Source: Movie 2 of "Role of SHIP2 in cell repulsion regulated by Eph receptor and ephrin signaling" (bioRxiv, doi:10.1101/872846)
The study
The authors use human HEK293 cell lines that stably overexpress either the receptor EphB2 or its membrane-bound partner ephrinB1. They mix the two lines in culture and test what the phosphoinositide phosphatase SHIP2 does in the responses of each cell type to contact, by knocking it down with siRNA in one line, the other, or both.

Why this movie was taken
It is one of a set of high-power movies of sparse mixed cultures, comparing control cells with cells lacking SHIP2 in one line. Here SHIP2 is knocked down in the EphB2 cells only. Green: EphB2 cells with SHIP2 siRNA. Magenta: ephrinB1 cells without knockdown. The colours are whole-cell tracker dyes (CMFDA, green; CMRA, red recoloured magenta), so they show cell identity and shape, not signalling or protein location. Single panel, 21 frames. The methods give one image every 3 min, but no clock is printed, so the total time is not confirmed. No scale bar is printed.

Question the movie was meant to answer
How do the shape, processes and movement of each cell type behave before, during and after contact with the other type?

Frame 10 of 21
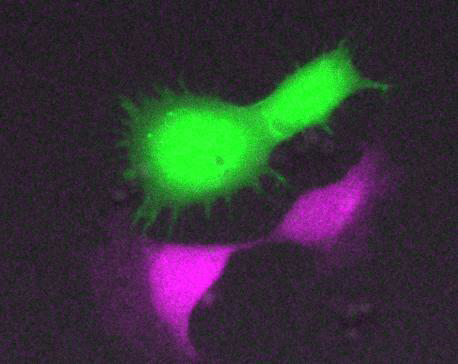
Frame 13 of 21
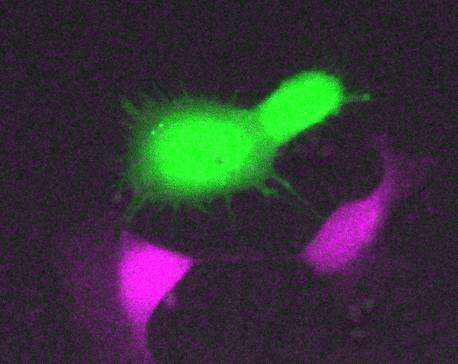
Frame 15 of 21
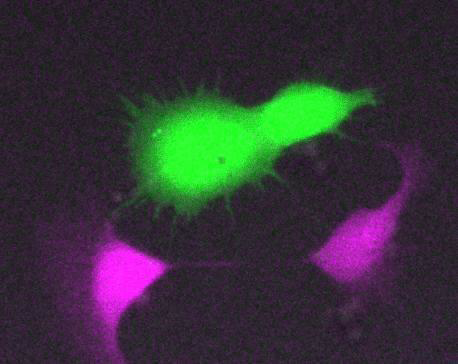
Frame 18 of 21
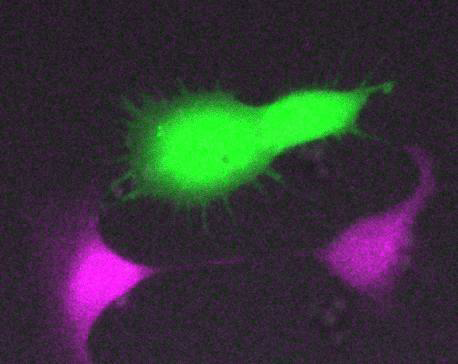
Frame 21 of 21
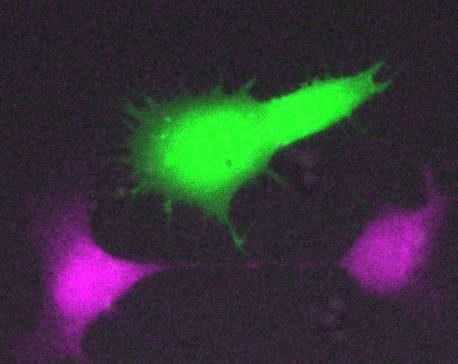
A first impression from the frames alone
The tether carries a brighter segment that stays near its middle as it lengthens. Frames: from about frame 16 a brighter stretch, bead-like in 19-20, lies near the midpoint between the two tether roots and shifts with that midpoint as the cells separate. Established: a midbody sits mid-bridge between sister cells, and tubes under tension can also form beads. Inference: if it is a midbody, these are recent sisters whose mutual pull is a failed or late abscission, so their outward movement would be post-mitotic separation as much as repulsion from EphB2 cells. The tether is near the noise limit, so position is approximate.

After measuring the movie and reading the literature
Bead on a stretching thread is probably ordinary
As two human cells move apart, a bright stretch on the thin thread between them shrinks to a small bead near the middle; beads also appear on cell tails in the paper's other movies, so the bead alone does not show that the two cells are newly divided sisters, though that is not ruled out.

The tests that would settle what this bead is (tubulin label, lineage before frame 1, bleaching) cannot be run on these movies, and I found no dividing pair to show how a midbody looks with this dye. What follows is one tether in one movie.

Two ephrinB1 cells touch when the movie opens and draw apart, leaving a thin thread. The first reader saw a bright segment staying near its middle and asked if it is a midbody, making the cells sisters.

The segment is real. It exceeds 80 profiles taken beside the thread and 450 simulated uniform threads put through similar compression. But it is near the middle in only 3 of 9 frames. In frames 14-18 it is a stretch 29-62 px long on the brighter cell's side, peaking at 0.34-0.41 of the length. A compact bead appears in frames 19-21, at 0.49-0.55, and frame 19 is marginal. The midpoint scarcely moves, so following it and staying still are hard to tell apart. Against my reading, the peak does shift with the midpoint over frames 16-21 (r=0.88, six points).

Nor does the dye visibly gather: the bright stretch holds about half as much signal once it is a bead, with no rise in peak. What is seen is a stretch shrinking to a bead. That tension does this is untested.

The stronger evidence comes from other movies. Five threads in Movies 1, 3 and 4 carry beads, none in knockdown cells, and two were seen to gain one. In Movie 4 two ephrinB1 cells whose bodies begin apart meet, then part; the tail drawn out thins and beads. That thread came from a contact made during the movie, not from a division. None of the five, however, is a clear match to a firmly two-ended tether with one central bead, and Movies 5 and 6 gave no clear case.

The two cells differ 1.6-1.8-fold in measured dye, weak evidence against equal sisters because one is cut by the frame and saturates. So the midbody reading is unsupported rather than refuted; I give it about 10%, and a contact-drawn thread with a varicosity about 75%.

The preprint shows the young tether in Fig. 4B'' without discussing it, and Suppl. Fig. 1 is too coarse to show tethers. Swellings on retraction fibres (PMC9950420) and nanotubes left between parting HEK293 cells (PMC9769577) are known. What remains is one more instance, and a minor caution that homotypic parting may contribute to this example of repulsion.

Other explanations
1. Midbody in a persistent sister bridge (about 10%). For: final fraction 0.49-0.55, single dominant bead in f20-21, peak moves with the midpoint in f16-21 (r=0.88, n=6), contact unbroken from f1. Against: no compact central body before f19; long off-centre stretch first; cells already spread at f1, no division seen; integrated dye ratio 1.6-1.8 in f10-21, weak because the brighter cell is cut and partly saturated and no known sisters were measured. No midbody positive control was found, so failure to see an early midbody in dye is also weak.
2. Two processes abutting or overlapping, bright end being the junction (about 10% as a sole cause; also compatible with the best explanation). For: step edge at x=238-245, f14-18. Against: bead is later an isolated peak at x=251-253.
3. Moving cargo or migrasome-type swelling (about 4%). No marker.
4. Compression or noise alone (about 1%). Against: checks.

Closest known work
Nearest: PMC9950420 (opened): swellings form on retraction fibres, and a tension jump makes mobile swellings on tubes from cell-derived vesicles. Same: cell-derived tube with a local swelling. Differs: membrane and tetraspanin labels, not a two-cell tether.
PMC9769577 (opened): nanotubes in HEK293 cells including uninfected controls, up to 50 µm, modelled as pulled out when touching cells part. Same: cell line, length, origin. Differs: infection study.
PMC7018976 (opened): theory, cites beads seen on intercellular nanotubes.
PMC5550979 (opened): same assay system; weak homotypic repulsion and actin-rich retraction fibres. No beads in the passages read.
PMC7994562 (abstract only): midbody bridge, the rival.
Left as new: only that one such thread occurs between two ephrinB1 cells in this movie.

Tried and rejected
Condensation of the bright stretch into the bead: not supported, signal about halves and the peak does not rise. Bead tracking against midpoint, roots and lab frame: 3 frames do not separate the models. Compression as sole cause: rejected by simulation. Equal-dye sister test: uncalibrated, weak. Search for a dividing pair in Movie 4 as midbody control: the site inspected was a cell contact, so no positive control.

